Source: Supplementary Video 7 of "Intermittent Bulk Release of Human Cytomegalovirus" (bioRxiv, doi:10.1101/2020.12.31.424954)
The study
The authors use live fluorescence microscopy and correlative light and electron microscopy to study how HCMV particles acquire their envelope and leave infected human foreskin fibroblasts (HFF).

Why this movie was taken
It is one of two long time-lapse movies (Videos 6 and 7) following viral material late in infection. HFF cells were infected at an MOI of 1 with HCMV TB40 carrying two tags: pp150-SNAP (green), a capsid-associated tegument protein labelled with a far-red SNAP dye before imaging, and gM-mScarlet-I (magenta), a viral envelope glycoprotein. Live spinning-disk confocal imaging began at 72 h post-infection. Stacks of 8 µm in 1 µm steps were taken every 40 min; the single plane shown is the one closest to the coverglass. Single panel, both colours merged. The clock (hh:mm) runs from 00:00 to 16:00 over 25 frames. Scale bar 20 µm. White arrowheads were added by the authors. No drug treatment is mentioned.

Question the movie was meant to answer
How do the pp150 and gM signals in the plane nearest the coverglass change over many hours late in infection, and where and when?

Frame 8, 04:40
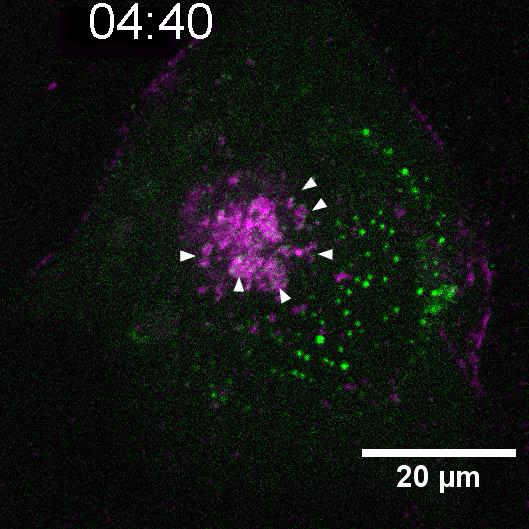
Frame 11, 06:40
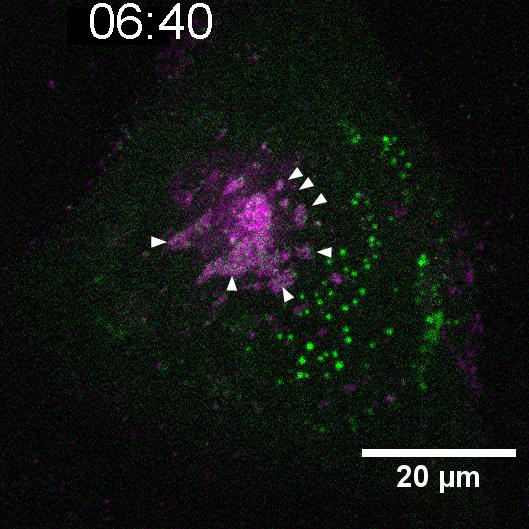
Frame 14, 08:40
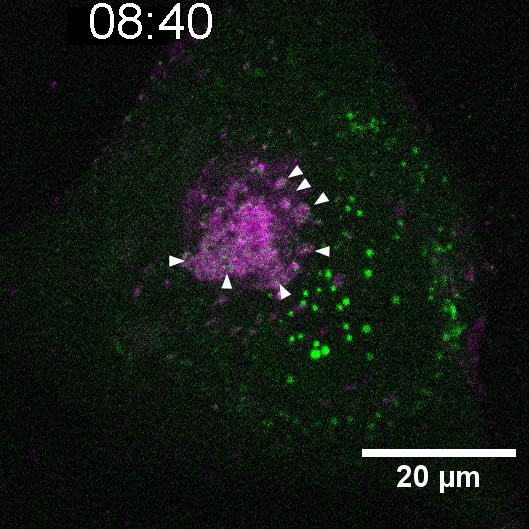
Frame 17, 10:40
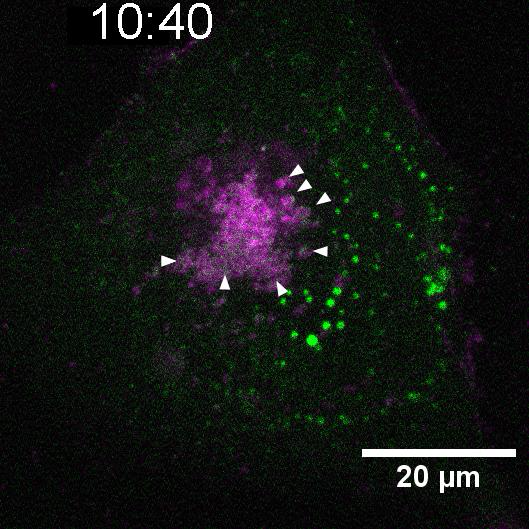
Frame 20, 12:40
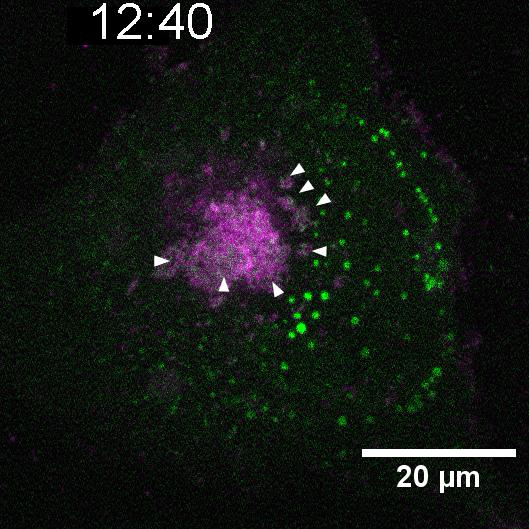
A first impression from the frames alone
Satellite gM bodies the authors did not mark also hold fixed positions for hours, some with little pp150. Seen: several small, dim gM bodies recur at nearly the same place, by eye within about half a micrometre. The clearest runs from about 04:00 to 16:00, the fainter far one from about 03:20 to about 12:00, and a lower one from about 04:40 to 10:40. pp150 bodies wander around them and the compartment changes shape. Inference: fixity is not unique to the arrowed, capsid-bearing sites. The basal surface may carry a wider field of fixed gM patches, such as capsid-poor exocytic products, adhesion-linked membrane, tethered endosomes, or gM debris already on the glass that showed once the plane moved closer to it at 02:40. This matters because immobility is the main evidence for deposited virus here. The satellites are either an overlooked set of release sites or a sign that immobility is not specific.

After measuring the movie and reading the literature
Fixed viral membrane patches; clearest is already published
In one infected cell, many small patches of a viral envelope protein stay put for hours, but the clearest one is a body the authors already show in Figure 3C as a release site, it does hold a little of the capsid-linked protein, and many others may be older material on the glass.

What cannot be tested comes first: no surface stain, EM or raw stack exists here for these bodies, so whether they lie outside the cell, and what they hold, is inferred. All counts are from one cell unless stated.

The observation holds. The three named gM satellites scatter by 0.09-0.10 µm, no more than a speck on bare glass (0.13 µm), whereas random places give 0.25 and places holding pp150 bodies 0.38. They belong to a field of 46 persistent gM sites, against none in shifted-frame controls; 32 lie under the cell, 9 at its edge and 5 on bare glass. Most gM spots in any frame are nevertheless not re-found.

'Some with little pp150' also holds, narrowly. 16 of 32 under-cell sites are at background and 16 are above it. The far and lower satellites are at background; two arrowed sites and one unmarked site have pp150/gM of 0.67-0.99. The clearest satellite, S1, is low but not empty: while bright, its pp150 exceeds 99% of null paths, at a ratio of 0.13. Later it is at background, where a signal that weak would usually be missed. My first reading, a capsid-free release, is withdrawn.

The framing is wrong for S1. It is unmarked in the video, but Fig. 3C shows the same cell in gM alone and follows S1 as, by my reading of the arrows, one of 'two EVAs'. S1 moves 1.8 µm between frames 5 and 7, stops and fades; its spreading is noisy. This is the authors' own kind of event, neither overlooked nor inoculum debris.

Most other satellites cannot be dated. Bare-glass spots rise from 0 to 17 over frames 1-5 as the plane reaches the glass, and the satellites appear with them; 25 of 32 under-cell sites are visible by frame 6. They may be older material. So immobility shows that gM is stuck, not when it was released; arrival followed by arrest is the better evidence, and the authors use it.

In Video 6, the one other movie opened, 52 fixed sites stay after the cell leaves, many far from arrowheads, and none is pp150-negative, though colour leakage there limits that test.

The paper already says that patches do not diffuse, are left behind and are heterogeneous, and Figs 1, 5 and S9 show basal gM with variable pp150. Fixed gM puncta without capsids are known for alphaherpesviruses. What remains is a count of unmarked sites and their ratios in one cell: a useful caution, not a new finding.

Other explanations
1. Older deposits (inoculum, neighbours, earlier release) revealed as the plane reached the glass. For: bare-glass spots 0 to 17 over frames 1-5; 25 of 32 under-cell sites visible by frame 6. Against: S1 moved 1.8 µm first; at least (207,323) and (317,223) appear at frames 7-8. S2, low and most early sites 50%; S1 5%.
2. Capsid-free release by this cell. For: S2 and low at null pp150. Against: S1 has pp150; 0 of 52 pp150-negative in Video 6; weak pp150 is hard to see under the cell. 10%.
3. Tethered endosome or adhesion-linked membrane. For: most sites are under the cell. Against: same scatter on bare glass; sites outlast the cell in Video 6. 15-20%.
4. Different mobile bodies passing through, or noise. Against: 0 sites in shifted controls. Under 2%.
5. Drift or registration artefact. Against: bare-glass speck net 0.12 µm. Under 2%.

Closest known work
- PMC9352052 (opened in part), the published source and nearest paper. Same: immobile gM/pp150 patches left on the substrate, S1 in Fig. 3C, heterogeneous content. Left as new: only the count of unmarked fixed sites (46 in one cell) and the per-site pp150/gM ratios.
- PMC10883806 (opened in part): HSV-1 gM puncta with or without capsid, mostly immobile after exocytosis. Differs: alphaherpesvirus, single particles, minutes.
- PMC4959669 (opened in part): PRV capsid-negative light particles stay punctate after exocytosis. Differs likewise.
- PMC12046292 (search opening only): HCMV virions, dense bodies and vesicles coexist outside cells.
- PMC11473597 (search opening only): migrasomes; not tested here.

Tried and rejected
- My first draft held that S1 carries almost no pp150, as a new kind of release. A path-following null with a sensitivity test went against it: S1 is above 99% of null paths, ratio 0.13 while bright. Withdrawn. The earlier 0.02 used late, fixed-place frames.
- Arrowhead bleed into the comparison sites: A and a2 are 11 and 16 px from white pixels, (207,323) 32 px; not the cause of their pp150.
- Tracking S1 back with a 4 px search failed; redone. The random-scatter null returned NaN; redone.
- Video 6: 135 sites included the cell tail, 4 of them with low pp150; 52 after masking, none negative. Its red channel shows the cell body, so colour leakage could hide low-pp150 sites.
- Early versus late under-cell pp150 (25 vs 7, p = 0.03): the late group includes an arrowed site; not used.
- Keyword search for 'immobile', 'Video 7' found nothing; text read by offset.

